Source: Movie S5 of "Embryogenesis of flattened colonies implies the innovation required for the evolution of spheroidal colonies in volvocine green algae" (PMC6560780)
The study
The authors film embryos of two volvocine algae with flattened colonies, Gonium pectorale and Tetrabaena socialis, and also stain basal bodies, nuclei and microtubules in fixed samples, to compare how their colonies form with what is known from relatives that make spheroidal colonies.

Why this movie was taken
It is the side-on record of T. socialis (strain NIES-571, untreated, from synchronous culture); a companion movie shows the anterior view. One embryo is seen from the anterior-lateral angle by light microscopy with Nomarski optics, single panel, no fluorescent marker. Green is chloroplast; the transparent region opposite it is the apical end of a cell, so the two together show the cell's long axis. One image every 2 min; the printed clock (h:min) runs from 00:00 to 03:38. Playback 1,800x. Scale bar 5 µm. Embryos drifted and turned during filming, so the authors manually adjusted image position and angle.

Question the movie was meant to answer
How do the number, position, orientation and shape of the daughter protoplasts change, if at all, during embryogenesis?

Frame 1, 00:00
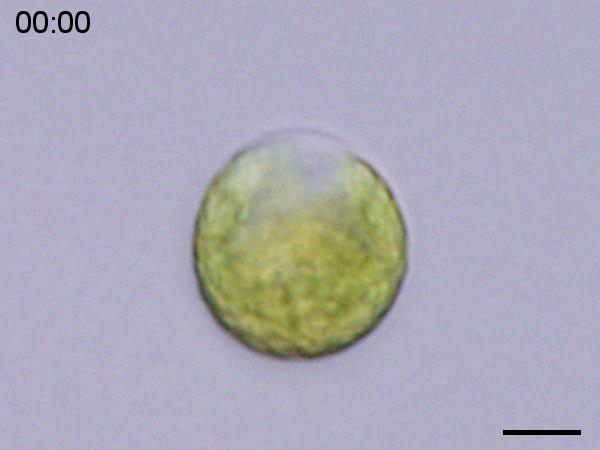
The system is a reproductive cell of *Tetrabaena socialis*, one of the simplest colonial volvocines, whose colonies normally have four cells. Such a cell grows several-fold, then divides without growth between divisions; two lengthwise rounds, the second perpendicular to the first, give four daughters (PMC3859500). From work on *Chlamydomonas* and other relatives, the basal bodies sit at the apical end, and their microtubule rootlets help place the nucleus and cleavage furrow. The cup-shaped chloroplast fills the basal end, so the clear apical cytoplasm reports polarity without a label.

Spheroidal relatives turn their flagellar ends outward in two ways. Volvocaceae such as *Eudorina* invert the finished cell sheet, whereas in *Astrephomene* the daughter protoplasts rotate gradually between divisions, without inversion (PMC5103382). The movie asks whether these few protoplasts bend, rotate or move, or simply stay where division leaves them.

At 00:00 the embryo appears to be a single protoplast, about 14 µm across, with no complete furrow. Chloroplast fills the base and climbs both flanks, leaving one clear apical region, so there is still a single long axis lying nearly in the image plane. The thin outline beyond the clear cap is probably the parental wall. The slight basal notch could be an early furrow or just chloroplast lobing; one frame cannot tell. Nuclei and basal bodies are not resolved.

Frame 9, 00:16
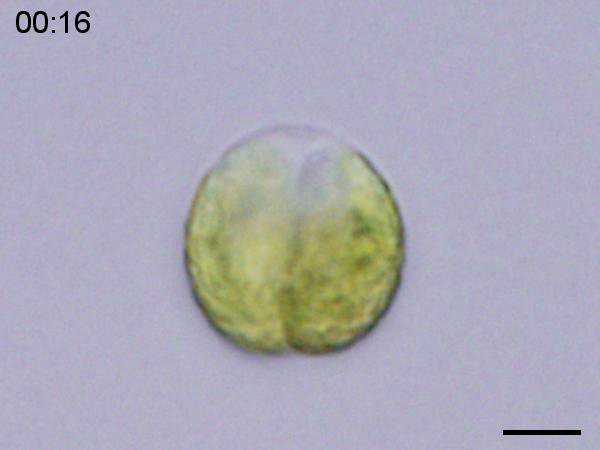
The reproductive cell has gone through its first cleavage, splitting lengthwise into two protoplasts side by side. For the first 10 minutes it stays a single unit with one clear apex. At 00:12 a sharp cleft cuts into the basal chloroplast; by 00:14 the furrow runs up into the clear cytoplasm, and by 00:16 it is more distinct apically. So most of the visible ingression took about 4 minutes. Whether the two protoplasts are fully separated is not resolved.

Because the furrow follows the long axis, each half inherits basal chloroplast and a clear apex, and the two axes remain nearly parallel. Nuclear division presumably came just before, during the outwardly quiet phase. In *Chlamydomonas*, rootlet-associated microtubules guide a furrow that starts near the basal bodies. Here the base shows the cleft first, but an earlier apical start could be missed, because a furrow has little contrast in clear cytoplasm.

Overall size barely changes, as expected for division without growth, and the smooth outline still spanning both apices supports a retained parental wall. The early basal notch lay at the site of the later cleft without visibly deepening before 00:10, so it may mark a gap in the chloroplast made ready for the furrow.

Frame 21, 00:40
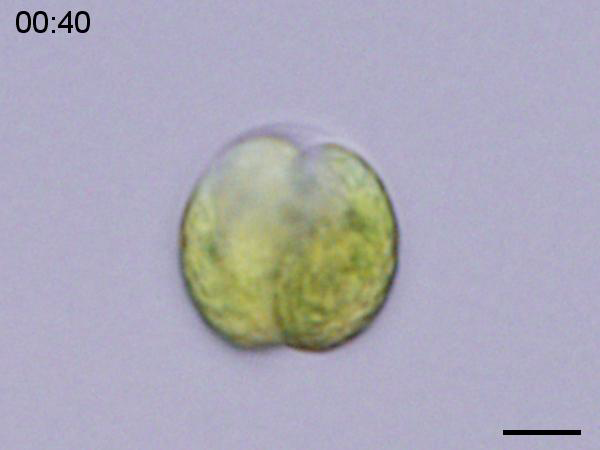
The embryo completes its first division into a two-cell stage rather than starting an obvious second one. Each daughter rounds its own apex: a notch opens between the clear ends by about 00:24 and is sharp by 00:28, while the boundary becomes traceable almost from end to end. The furrow has therefore probably finished or nearly finished, though thin cytoplasmic bridges, which electron microscopy shows across both division planes of four-celled *T. socialis* embryos (PMC3859500), would not be resolved. The smooth outline now bridges the notch without following it, stronger evidence that it is the parental wall confining the pair.

Both protoplasts keep chloroplast basally and clear cytoplasm apically, so polarity and nearly parallel axes persist, with no inward turning of the apices. The slow phase probably covers preparation for the next mitosis, but nuclei remain invisible.

The sister boundary blurs and sharpens from frame to frame: blurred at 00:34, crisp at 00:36, blurred again at 00:40. Such reversals within 2 minutes fit small focus or tilt changes, not reshaping for a second cleavage; no new furrow is clear.

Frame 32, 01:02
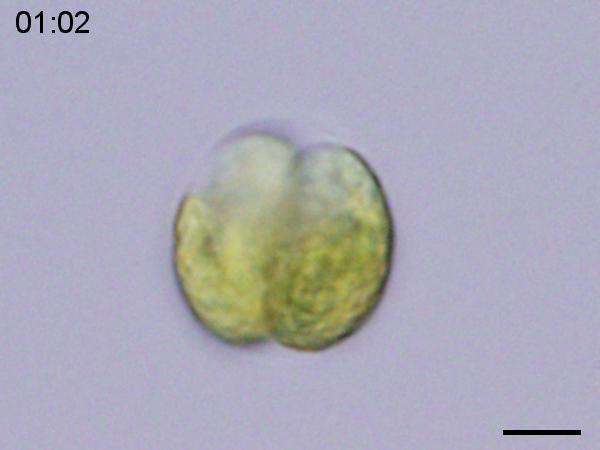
The embryo stays at two protoplasts and slowly rounds within its wall, with no sign that a second cleavage has begun. Their shared boundary sharpens from notch to base around 00:50-00:54 and blurs again by 00:58, the same brief alternation as before.

The more lasting change is in the apical cytoplasm. In both daughters the clear region becomes more distinct as chloroplast recedes basally. From about 00:54, and plainly by 01:02, one daughter's outer flank has a step where its pale apex meets a raised chloroplast shoulder, with the parental wall standing clear of it. The step is most simply the rim of the cup-shaped chloroplast, left exposed as the clear apex narrows and pulls back from the wall. A slight turn could also help to expose it. A second furrow perpendicular to the first would lie nearly in the image plane and be hard to see, but no line crosses the clear cytoplasm. In the companion embryo, seen from the anterior, the second furrow appears only about 90 minutes after the first, and here fewer than 50 minutes have passed.

Both apices still face the same way, with no inversion-like bending.

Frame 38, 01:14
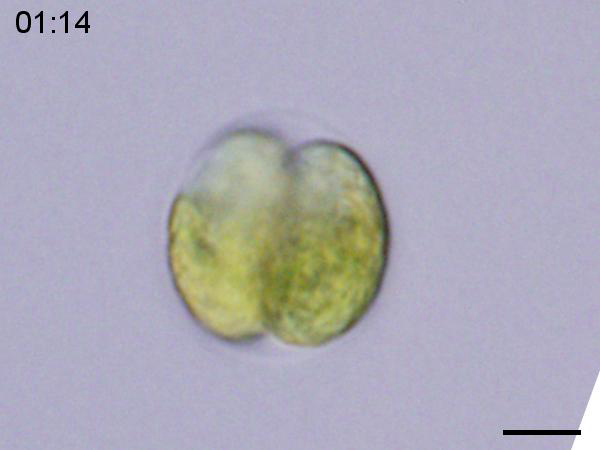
The embryo holds its two-cell arrangement: two protoplasts remain side by side, with parallel axes, apices facing the same way and no bending. The step on one daughter's outer flank persists for 12 minutes without deepening or moving inward. The first furrow cut most of its visible path in about 4 minutes, so the step is not behaving like an advancing furrow. It is more probably the rim of the cup-shaped chloroplast, where the chloroplast-lined flank meets the clear apex.

A second cleavage already finished in depth is unlikely. No new boundary crosses either clear apex, and the companion embryo, seen from the anterior where a second furrow would be obvious, is still two-celled an hour after its first. This embryo is therefore most likely between cleavages, though nuclei, which would show how far the next mitosis has gone, are not resolved.

The parental wall shows as a faint arc beyond both apices and, by 01:14, beyond the basal cleft as well, so it still encloses protoplasts that have rounded away from it.

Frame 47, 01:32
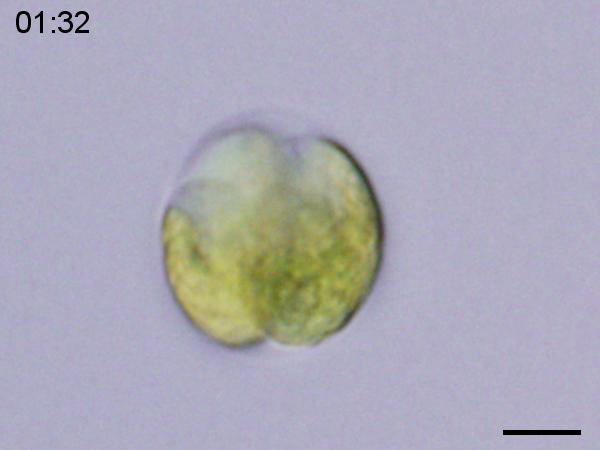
The embryo is reshaping at its apical end, and the second cleavage has very probably begun. Until 01:24 the two daughters keep their rounded apices and sharp notch. From about 01:26 the apex beside the notch in one daughter loses its crisp outline, and by 01:32 the notch is shallower and the sister boundary indistinct through the clear cytoplasm. The basal cleft persists, so the daughters have not fused; they are probably changing shape against each other, although a slight tilt could also blur the boundary.

More telling, the other daughter develops a fine curved line running inward through its clear apex from the flank, about 1 µm apical to the chloroplast shoulder. Nothing is there at 01:24; it is faint at 01:28 and clear by 01:30. A new furrow seen obliquely, or the apical edge of a new protoplast beside it, explains this best; a membrane fold remains possible. The timing fits: it comes about 75 minutes after the first furrow, and in the companion embryo, seen from the anterior, the second furrow first shows as a fine line about 90 minutes after the first. Four protoplasts still cannot be counted.

Chloroplasts stay basal and the apices face the same way, with no inversion-like bending.

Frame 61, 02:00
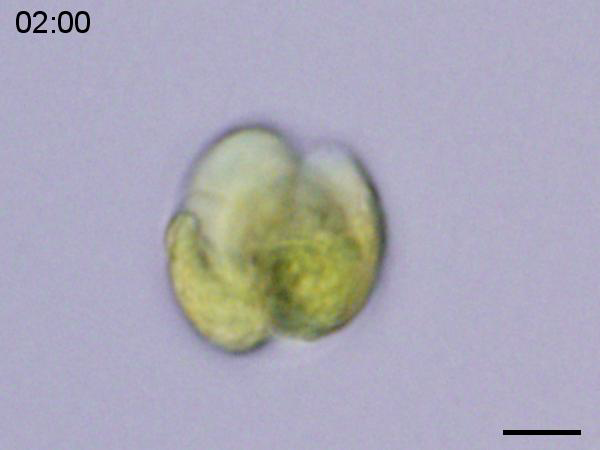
The embryo is probably completing its second cleavage, dividing largely in depth, though four separate protoplasts still cannot be counted. The apical notch reopens, clearly by 01:46. In the daughter whose apex had lost its outline at 01:32, a small clear bulge beside the notch grows into a smooth, rounded apex by 01:56-02:00, so the earlier shallowing was temporary.

That daughter's basal chloroplast also gains a crisp, curved upper edge by 02:00, as if a nearer protoplast overlapped one behind. In the other daughter, the chloroplast-lined flank becomes a blunt lobe set off from the clear apex, with a dark inner edge running toward the centre. The fine line of 01:32 stays above this lobe throughout. It reaches well into the clear apex until about 01:50; by 02:00 only its outer part is distinct, having moved basally together with the chloroplast shoulder. A line that keeps its place over the lobe is better read as the lobe's own apical margin than as a furrow cutting inward or a passing fold.

The half holding the lobe lengthens from about 14.7 to 15.5 µm, so its two products may be starting to slide past each other. Chloroplasts stay basal and the visible apices still face the same way, without inversion-like bending.

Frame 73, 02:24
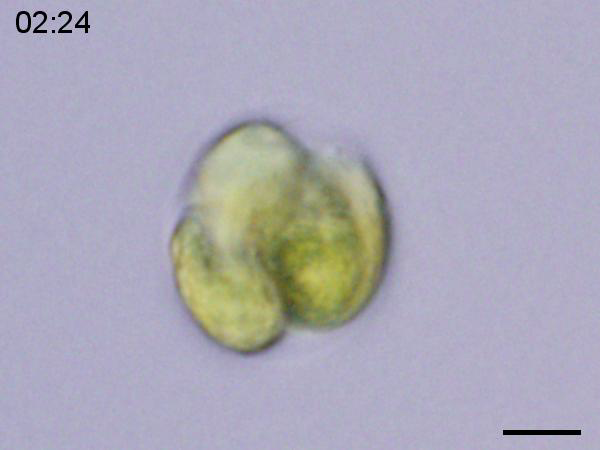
The embryo is separating and rounding the protoplasts formed by its second cleavage, and they are shifting slightly past one another along the apical-basal axis. The two halves, whose bases were level before cleavage, become stepped: the chloroplast-rich lobe comes to lie about 1.7 µm basal to its neighbour by 02:24, and the pale apex of its own half stands about 2.4 µm beyond the apex across the notch. The lobe's half stays long while the other shortens from about 13 to 12 µm. A tilt of a four-cell group should lengthen both halves alike, so sliding is likelier, with uneven rounding perhaps contributing. In the companion embryo, seen from the anterior, the two diagonal pairs also come to show different levels of chloroplast in focus within about 40 minutes of the second furrow.

The lobe fills out into a smooth oval, its inner edge curving cleanly away at the basal cleft. The neighbour's bright basal chloroplast becomes a more compact mass, with a paler band along the outer flank. The crisp upper edge seen at 02:00 softens after 02:08, so it is weaker evidence for overlapping cells. Four cells remain likely but uncounted.

Clear apices still lie together opposite the chloroplast-rich bases. Nothing here shows a protoplast rotating its axis or the group bending.

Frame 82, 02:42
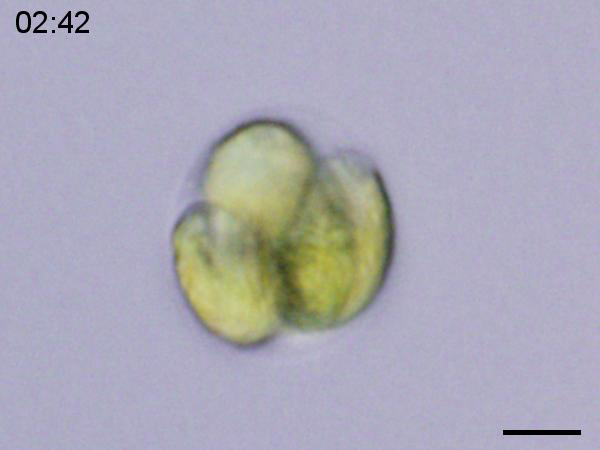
The second cleavage now has its clearest product: the blunt chloroplast-rich lobe of the earlier notes is a separate protoplast with its own polarity. A rounded outline closes over its upper end, faint around 02:32-02:36 and crisp by 02:42, enclosing clear cytoplasm above a chloroplast-filled base. This outline continues the fine line that first appeared above the shoulder at 01:28, so that line was most likely the new cell's apical margin. A bare chloroplast rim would not have its own clear apex, so that alternative is now much weaker.

The pale protoplast beside it rounds up too, its boundaries sharpening against both neighbours. Probably the plasma membranes are separating after cleavage, though the abrupt gain between 02:40 and 02:42 may partly be focus or a small turn.

In the remaining half, the chloroplast-rich part and the outer flank band, separated by an oblique line, are probably two more sisters. Three protoplasts are therefore clear and a fourth likely, the number expected for a *Tetrabaena* colony. The stepped arrangement reached by 02:24 now holds, with the base offset no longer growing, so the slight shift has stopped. The visible apices still point the same general way inside the parental wall, and no inversion-like bending or axis rotation appears.

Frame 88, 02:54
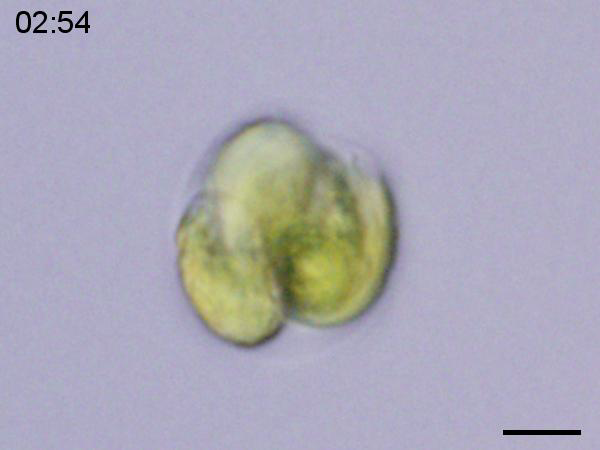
The embryo now holds the products of its second cleavage in their slightly stepped arrangement, and there is better evidence for a fourth protoplast. In the half next to the lobe, the basal chloroplast reads as a compact, rounded mass. Above it is a small clear area, bounded by a darker oblique line from the outer band, which keeps its own pale tip and chloroplast-lined flank. Two cells, each with its own polarity, explain this better than one folded chloroplast, although their boundary is not traceable end to end.

The separated lobe keeps its basal chloroplast, and its clear apical strip lengthens along its inner side. Most of that change comes by 02:44, so a slight turn is likelier than cytoplasmic rearrangement. The pale protoplast's basal boundary softens and sharpens repeatedly, so I would not call it movement or fusion.

The faint parental wall still encloses the group. No third cleavage, axis rotation or inversion-like bending appears. The cells keep the positions they had reached by 02:24, which are not quite those that cleavage first gave them, because the lobe and its sister had already slid a little apart along the apical-basal axis.

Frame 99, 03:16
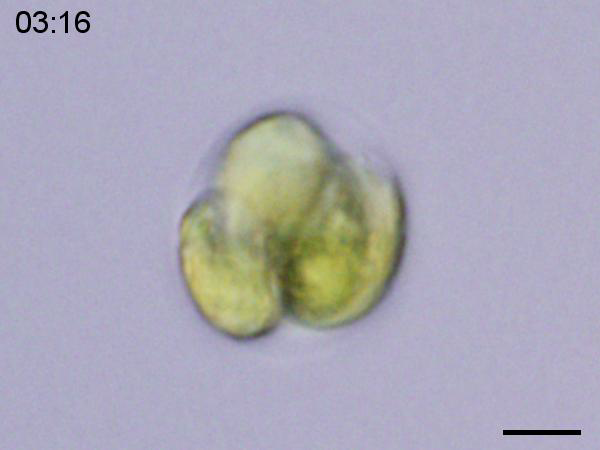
The embryo is mainly sharpening and rounding the four-cell-like group left by its second cleavage, probably as sister membranes finish separating. The pale protoplast gains the clearest edge: its base becomes a smooth curve against both neighbours, distinct by about 03:02-03:04 and, after a brief softening, still there at 03:16. Its dome also narrows and the dip toward the outer band opens. Because that boundary is now traced more fully, it supports a separate cell, not a thin flap of one beside it.

The separated lobe rounds up at its apical end, while its clear inner strip shortens again. That reversal fits the slight turn proposed at 02:54 better than lasting cytoplasmic movement. The compact chloroplast and the outer band keep their positions, still divided by an oblique line, so the fourth cell remains likely but not fully outlined.

Each visible chloroplast stays basal, and the faint parental wall still spans the gaps. I see no third furrow, axis rotation or inversion-like bending.

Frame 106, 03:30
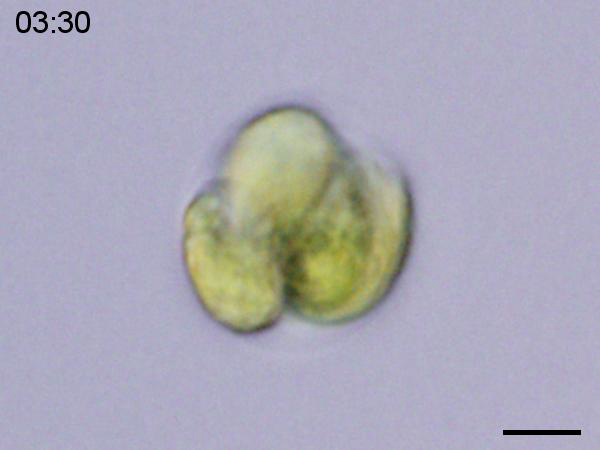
The embryo is holding its four-cell-like group in place, with sister boundaries only becoming a little easier to follow. The edge between the pale protoplast and the cell with the compact chloroplast sharpens from about 03:26 and runs obliquely down to the shared centre by 03:28-03:30. On that cell's other side, a darker line and the curved chloroplast edge now separate it more fully from the outer band. It therefore reads as a wedge-shaped cell with a small clear apex above basal chloroplast, which strengthens the count of four, although the deepest part of its boundary is still unresolved.

The separated lobe's apical end looks narrower at 03:30, with a slight dent in its outer flank; a small turn or local rounding could explain this, and it is too recent to call a furrow.

More than half an hour after the lobe became distinct, the visible axes and neighbours persist without inversion-like bending. The base offset has eased to about 0.8 µm, by relaxation or a slight turn, and the group is only about 0.5 µm wider than at 02:42, so these cells are not spreading apart. Cytoplasmic bridges, which persist in this species until after new flagella form inside the parental wall (PMC3859500), probably help to hold them.

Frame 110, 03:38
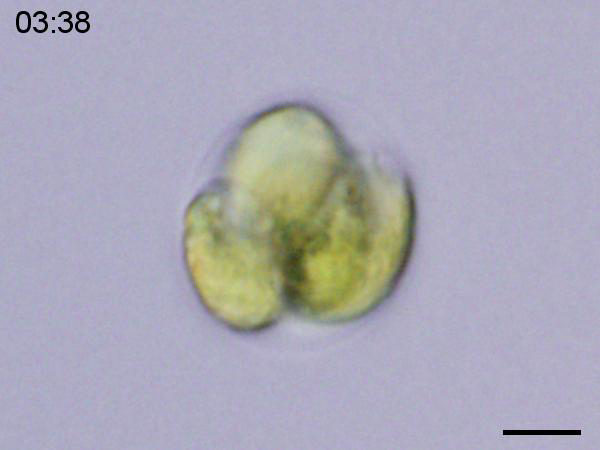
The embryo ends the movie as a stable four-cell-like group. The positions, shapes and basal-to-apical polarity of the protoplasts barely change over these last 8 minutes. The dent in the separated lobe does not deepen and is less marked by 03:38, so it was not the start of a third cleavage. The cell with the compact chloroplast keeps its wedge shape between the pale protoplast and the outer band. Dark spots in its apex and fine marks near the band's tip, both seen on and off since about 02:40, show again at 03:38. They recur in the same places, so they are probably real structures coming in and out of focus, but they are too fine to identify as organelles or as new flagella, which in this species do form inside the parental wall (PMC3859500). The wall shows faintly around the whole group, so the colony has not been released.

The arrangement has been nearly fixed since about 02:24, after the slight apical-basal sliding that followed the second cleavage. No inversion-like bending and no turning of a chloroplast-to-apex axis is visible. Turning of a cell about its own long axis would not show here; basal-body staining could test it.

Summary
*Tetrabaena socialis* builds its colony by cutting one large cell into four inside the parental wall, without growth between divisions. Each furrow shares out basal chloroplast and clear apical cytoplasm, so daughters inherit the mother's polarity. Microtubule rootlets position furrows in *Chlamydomonas* and may do so here, but they are not visible.

The cell stayed single until a lengthwise furrow cut in at 00:12-00:16. By 00:28 two protoplasts had rounded apart at their apices, with nearly parallel axes. This two-cell stage lasted until about 01:24. A fine line across one clear apex from 01:28 marked the second cleavage, largely in depth: it persisted as the apical edge of a chloroplast-rich lobe that was clearly a separate cell by 02:42. After cleavage, between about 01:50 and 02:24, the protoplasts slid slightly along the apical-basal axis. A wedge-shaped cell and an outer band made four likely by 02:54 and more so by 03:30. The group then kept its arrangement to 03:38, still inside the wall and without inversion-like bending.

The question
Largely answered. Number rises from one (00:00) to two (00:16-01:24), then three clear and probably four (02:42-03:38); the fourth boundary is never fully traced here, but the companion embryo, seen from the anterior, shows four. Position changes slightly after the second cleavage: the bases of the two halves, level at 01:26, differ by about 1.7 µm at 02:24 and 0.7 µm at 03:36, and the apical offset grows from about 0.8 to 2.4 µm by 02:24. In the companion the diagonal pairs likewise come to lie at different levels. Orientation shows no change: visible chloroplasts stay basal and clear apices face the same general way, unlike *Astrephomene*, whose protoplasts rotate between divisions (PMC5103382). Shape changes mainly by rounding and chloroplast ends stay blunt. The group neither bends nor spreads appreciably: its width rises only from about 14.7 µm at 02:42 to 15.3 µm at 03:36. Turning about a cell's own long axis cannot be excluded here. Release from the wall is not filmed.

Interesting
1. The divisions are widely spaced. The first furrow cuts in about 4 minutes, yet the second begins about 75 minutes later. The companion embryo waits about 90 minutes, so the delay is not a cleavage hidden in depth. It could reflect a slow mitotic cycle, or stress from imaging that both embryos shared. Sure of the delay, unsure of the cause; test with live nuclear or tubulin markers at several light levels.

2. Sister cells shift slightly after cleavage. One half lengthens while the other shortens, which tilt of the whole group does not explain well, and the diagonal pairs diverge in the companion too. Rounding cells may pack more closely within the wall by staggering, perhaps foreshadowing the final colony layout. Moderate confidence in the shift, low in its cause. Test with three-dimensional imaging of basal bodies and membranes through release.

3. Protoplasts round apart while the wall still spans the gaps, yet the group keeps its order. Cytoplasmic bridges, known from electron microscopy to link these embryonic cells even after new flagella form (PMC3859500), are the leading candidate; wall confinement could also contribute. Test by wall removal with lytic enzyme just after cleavage: cells that scatter would point to confinement, and cells that stay together to bridges.

